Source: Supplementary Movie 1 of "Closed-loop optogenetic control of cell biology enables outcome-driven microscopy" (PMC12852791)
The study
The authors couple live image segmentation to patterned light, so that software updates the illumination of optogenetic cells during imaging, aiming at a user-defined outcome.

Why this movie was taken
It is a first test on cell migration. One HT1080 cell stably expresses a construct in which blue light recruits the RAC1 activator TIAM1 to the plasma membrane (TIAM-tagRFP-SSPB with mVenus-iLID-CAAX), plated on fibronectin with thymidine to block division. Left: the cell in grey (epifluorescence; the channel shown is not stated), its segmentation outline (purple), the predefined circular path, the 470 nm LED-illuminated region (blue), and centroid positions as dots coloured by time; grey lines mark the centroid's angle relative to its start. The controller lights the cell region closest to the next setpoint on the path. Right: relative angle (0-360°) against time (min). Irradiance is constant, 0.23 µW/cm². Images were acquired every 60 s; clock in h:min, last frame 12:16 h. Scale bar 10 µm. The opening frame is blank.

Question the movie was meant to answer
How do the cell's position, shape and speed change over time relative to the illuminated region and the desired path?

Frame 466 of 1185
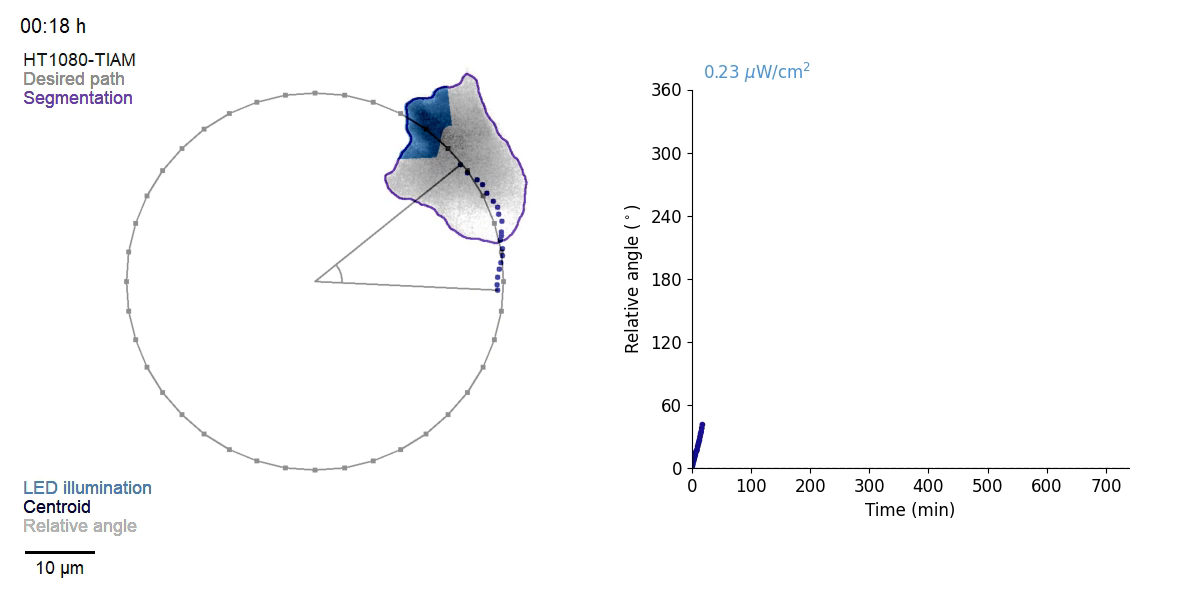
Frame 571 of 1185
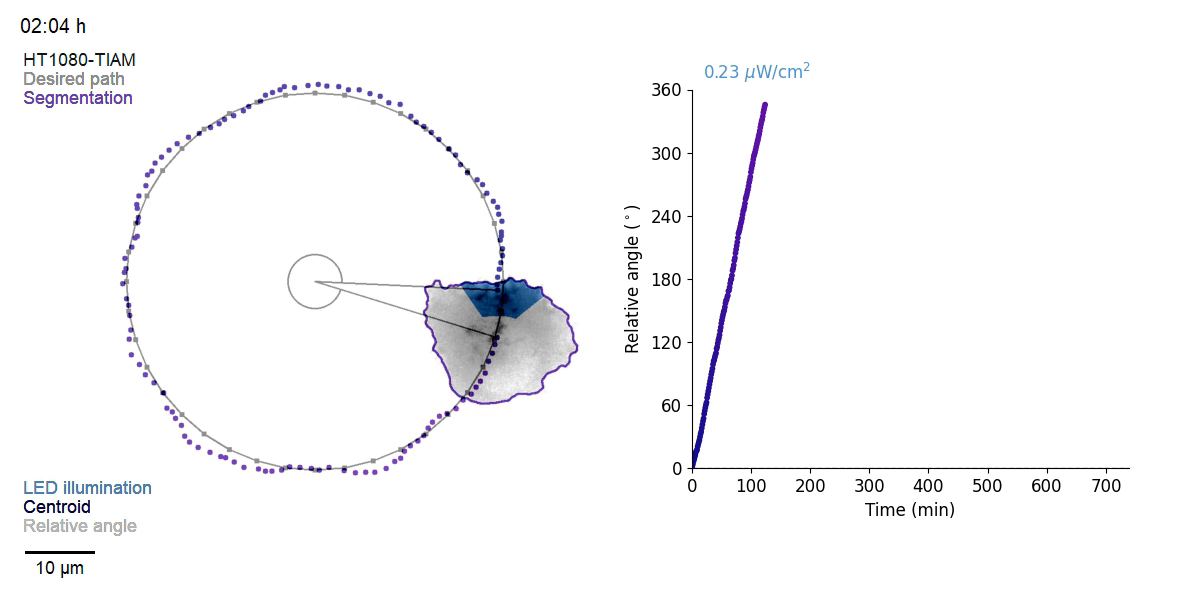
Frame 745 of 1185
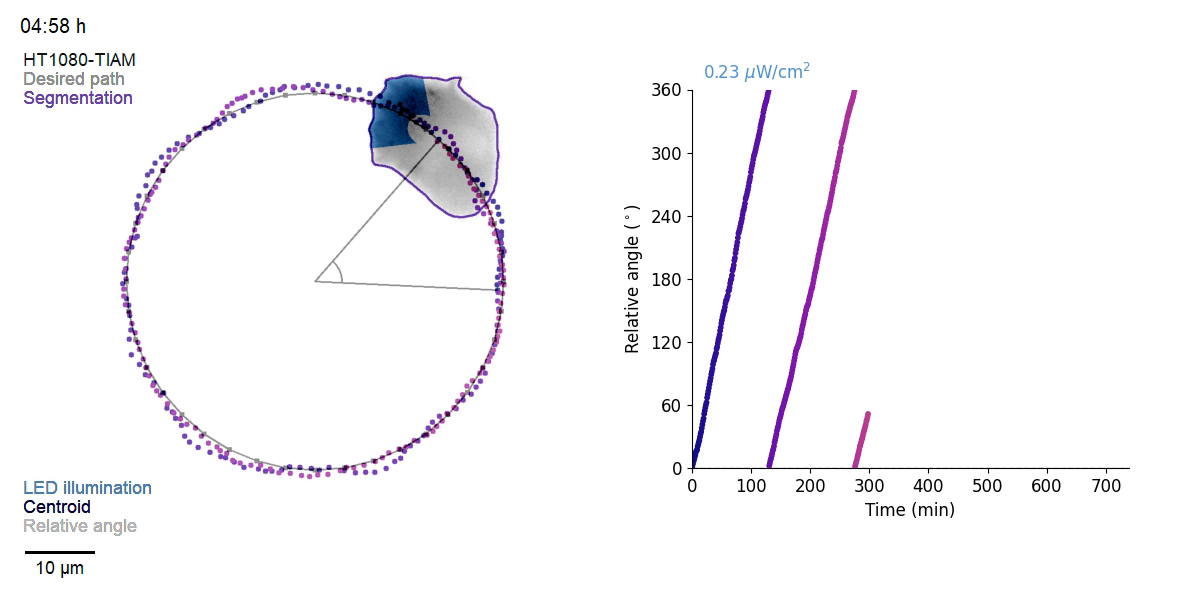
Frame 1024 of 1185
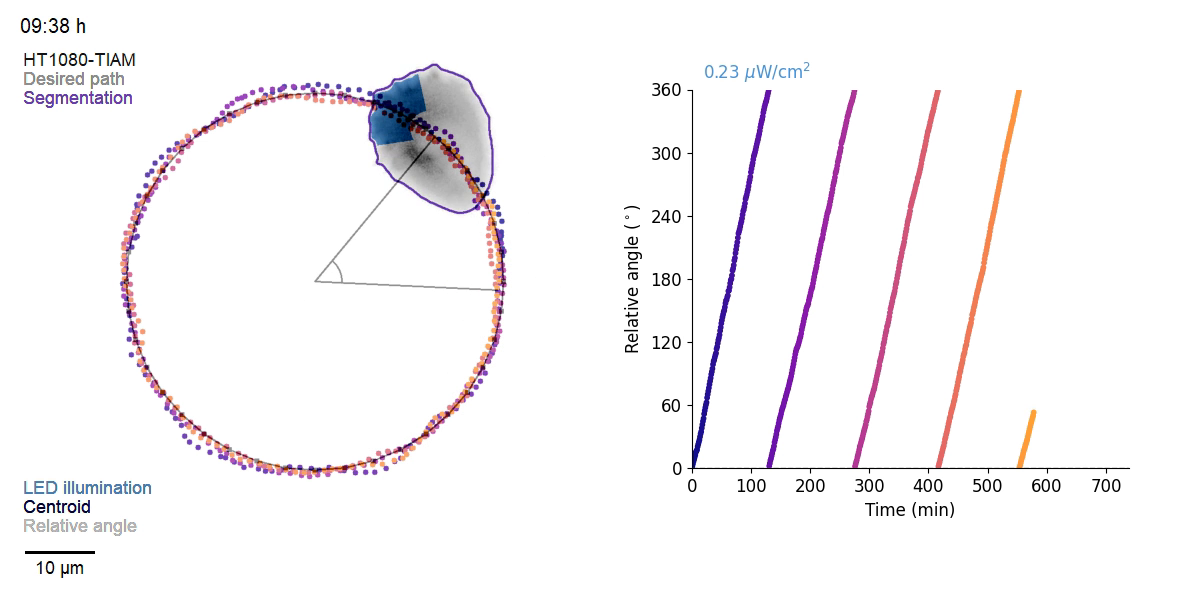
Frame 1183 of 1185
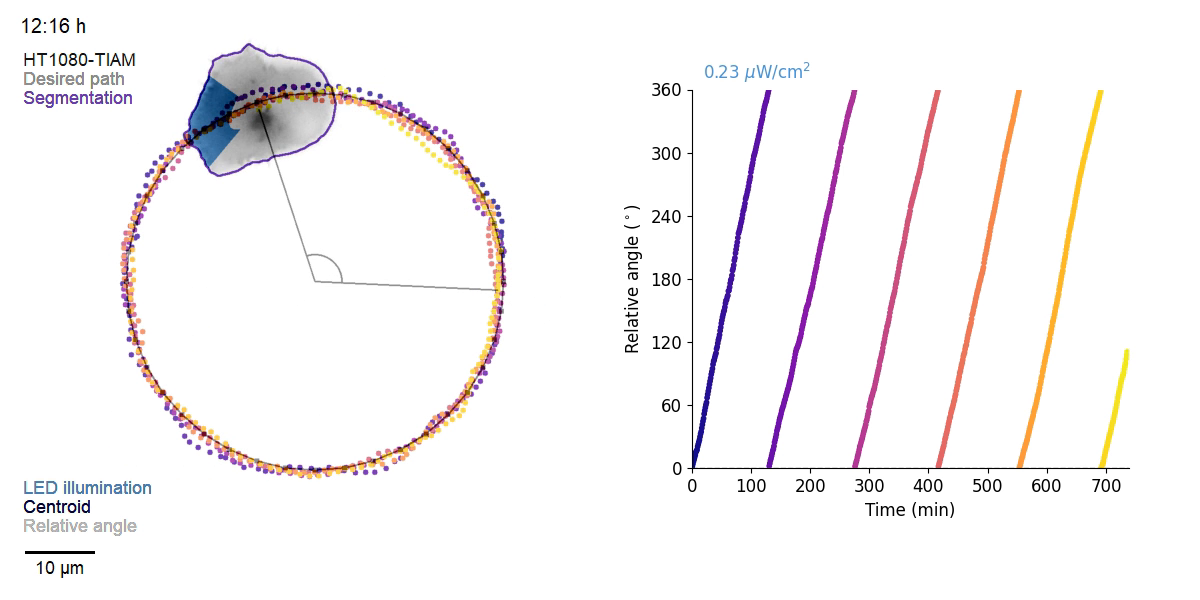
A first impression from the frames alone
Crawling speed has one slow and one quick side per lap, and on a one-way circle place cannot be told from heading. Seen: approximate readings of the angle trace give about 2.2-2.4 deg/min whenever the interval crosses the starting side (02:04-02:18, 04:24-04:54, 06:30-07:02, 09:06-09:38, 11:14-11:44). On the far side most readings are about 2.6-3.0 deg/min, for example 00:42-01:46, 05:26-05:58 and 10:10-10:42. The pattern recurs every lap at constant nominal irradiance and similar mean lap time, so noise or fatigue is a poor explanation. Inference: a single minimum opposite a single maximum is what a vector effect would give. The earlier notes read it as a fixed place, but the cell always has the same heading at the same place, so a heading effect fits equally well. Heading candidates are slow substrate or stage drift, a soluble or adhesive gradient, or medium flow. Place candidates are uneven fibronectin, uneven light or the cell's own deposits. An off-centre track of 1-2 µm on a radius near 27 µm would change angular rate by only several per cent, so geometry alone is probably too small.

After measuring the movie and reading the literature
Steered cell crawls slower on one side
One cell steered by light around a circle crawled on average about a tenth slower on one side and a tenth faster on the other over five laps, but with one cell, one direction and nearly equal lap times the movie cannot show whether place, heading or a slow change inside the cell is the cause.

The tests that would settle the cause, a reversed or displaced circle, another circle size, beads, light and fibronectin maps and many cells, cannot be run on this material. What follows concerns one cell.

A fibrosarcoma cell whose front is switched on by light was led around a circle of about 27 µm radius for just over five laps. True path speed averages about 74 µm/h by the movie's scale bar and carries one cycle per lap of 7.5 µm/h, about ten percent either way. It is slowest on the right near the start and fastest on the left. Five of five full laps show it, with maxima within 65 degrees of each other. Path length and angle agree, so geometry is not responsible.

The evidence is moderate. Rolling laps at random gives p = 0.011, but surrogates that keep the cell's slow fluctuations give 0.045, and a smaller second harmonic also stands out (p = 0.007), so one minimum and one maximum is a simplification. The reader was right that place cannot be told from heading. Time is a third confound: a sine of 138 min with no reference to position fits equally well, with one extra parameter.

Some causes are weakened, none excluded. Drift would need about 92 µm over the run and should shift the track along its own direction; the small shift points elsewhere, though its direction varies between laps. Debris in another dish holds still by eye for about two hours. The lit area seemed to follow speed, largely because overlaid dots cut the mask. Rebuilt, it varies by under three percent overall, but by ten percent in the first lap, and sector width still correlates with smoothed speed at 0.55. By movie 2's dose response, uneven light would have to be strong (inference). A local difference in the dish or a slow change in the cell remain the likeliest, about 75 percent together.

Movie 2, the only partly testable movie, gives no clear repeat and no clean negative. Its first two laps disagree (r = -0.24), yet their pooled peak lies 35 degrees from this cell's, and one lap pair correlates at 0.44. Irradiance also changed there. Whether the pattern is general is untested.

The paper already plots it. Supplementary Fig. 2b shows this cell's speed peaking mid-loop in each of five loops, while the text says the speed was relatively consistent. The averages of 24 and 58 cells show a low start without a matching fall at the end.

The finding is real in one cell, modest, already visible in print, and of undecided cause.

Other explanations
1. Stage or substrate drift (heading), about 4%. It needs about 7.5 µm/h in one direction for 12.3 h, about 92 µm (inference), and should push the track toward about -72 deg. Track displacement over laps 1-4 is 0.34 µm toward -139 deg. Against my reading: the laps range from 152 through 180 to -111 deg, so the direction is loose, and smoothed radius does correlate with speed (r = 0.42). Debris in movie 4 holds still by eye for about 2 h, but that is another dish; movie 1 has no visible landmarks.
2. Medium flow or a soluble or adhesive gradient acting on heading, about 7%. Same loose argument against; otherwise untested.
3. Lit area or shape changing round the lap, about 7%. A crude colour mask gave a 16% harmonic and r = 0.76, largely from dots cutting the mask. Rebuilt sectors give 2.8%. Against dismissing it: in lap 0 the rebuilt area varied by 6.0 of 60.7 µm2, and sector width correlates with smoothed speed at r = 0.55 (0.43 after removing the lap harmonic). Area and speed show no clear lead either way.
4. Uneven LED irradiance (within the place reading). Movie 2's plotted mean speed went from about 36 to 30 µm/h when irradiance fell from 1.49 to 0.79 µW/cm2; by that slope +/-10% speed needs roughly +/-30% irradiance (inference; another cell, other levels).
5. Controller effect at the start index, about 4%. Movie 2 starts near 224 deg, yet its pooled peak is near movie 1's absolute angle rather than the same distance from the start; weak evidence. Supplementary Fig. 2c is low at position 0 but not at 1, as a start-up transient would be (inference).
6. Off-centre geometry: excluded as sole cause by path speed; fitted centre off by 0.35 µm.

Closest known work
Nearest: PMC12852791 (source, opened): the same cell's lap-by-lap speed rhythm is already plotted in Supplementary Fig. 2b. Left as new: only the measured phase and amplitude, and the statement that place, heading and time are confounded.
PMC8257581 (opened in passages): MDCK cells leave footprints with fibronectin and laminin; speed is larger on conditioned substrates but does not vary significantly inside the visited domain. Differs: no guided laps and no slow side; the latter point speaks against footprints here.
PMC12424725 (opened in passages): closed-loop optogenetic migration including driven tissue rotation; no per-lap single-cell speed in the passages read.
PMC3585413 (abstract only): model in which speed depends on fibronectin density; no laps.
Searches 32, 33, 34, 36 and 38 brought up no closer case.

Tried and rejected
1. Lit area as the main driver: r = 0.76 came largely from overlay dots cutting my mask; rebuilt sectors vary by 2.8%. The width correlation of 0.55 remains, so this is reduced, not excluded.
2. Angular-rate geometry: path speed gives the same harmonic.
3. Cell area or elongation: smoothed correlations with speed 0.11 and -0.04.
4. Display grey level as a sign of uneven excitation: harmonic under 1%, but display scaling and overlays make this weak.
5. Movie 3: tracks lost early and avoidance stalls; not counted.
6. Movie 4 phase correlation: exact zeros in three regions, failure in the fourth, perhaps fixed image pattern; I relied on debris seen by eye.
7. Movie 2 as a clean negative: withdrawn, because its pooled phase is near movie 1's and one lap pair correlates at 0.44.
8. First tracking run gave no output and was replaced.

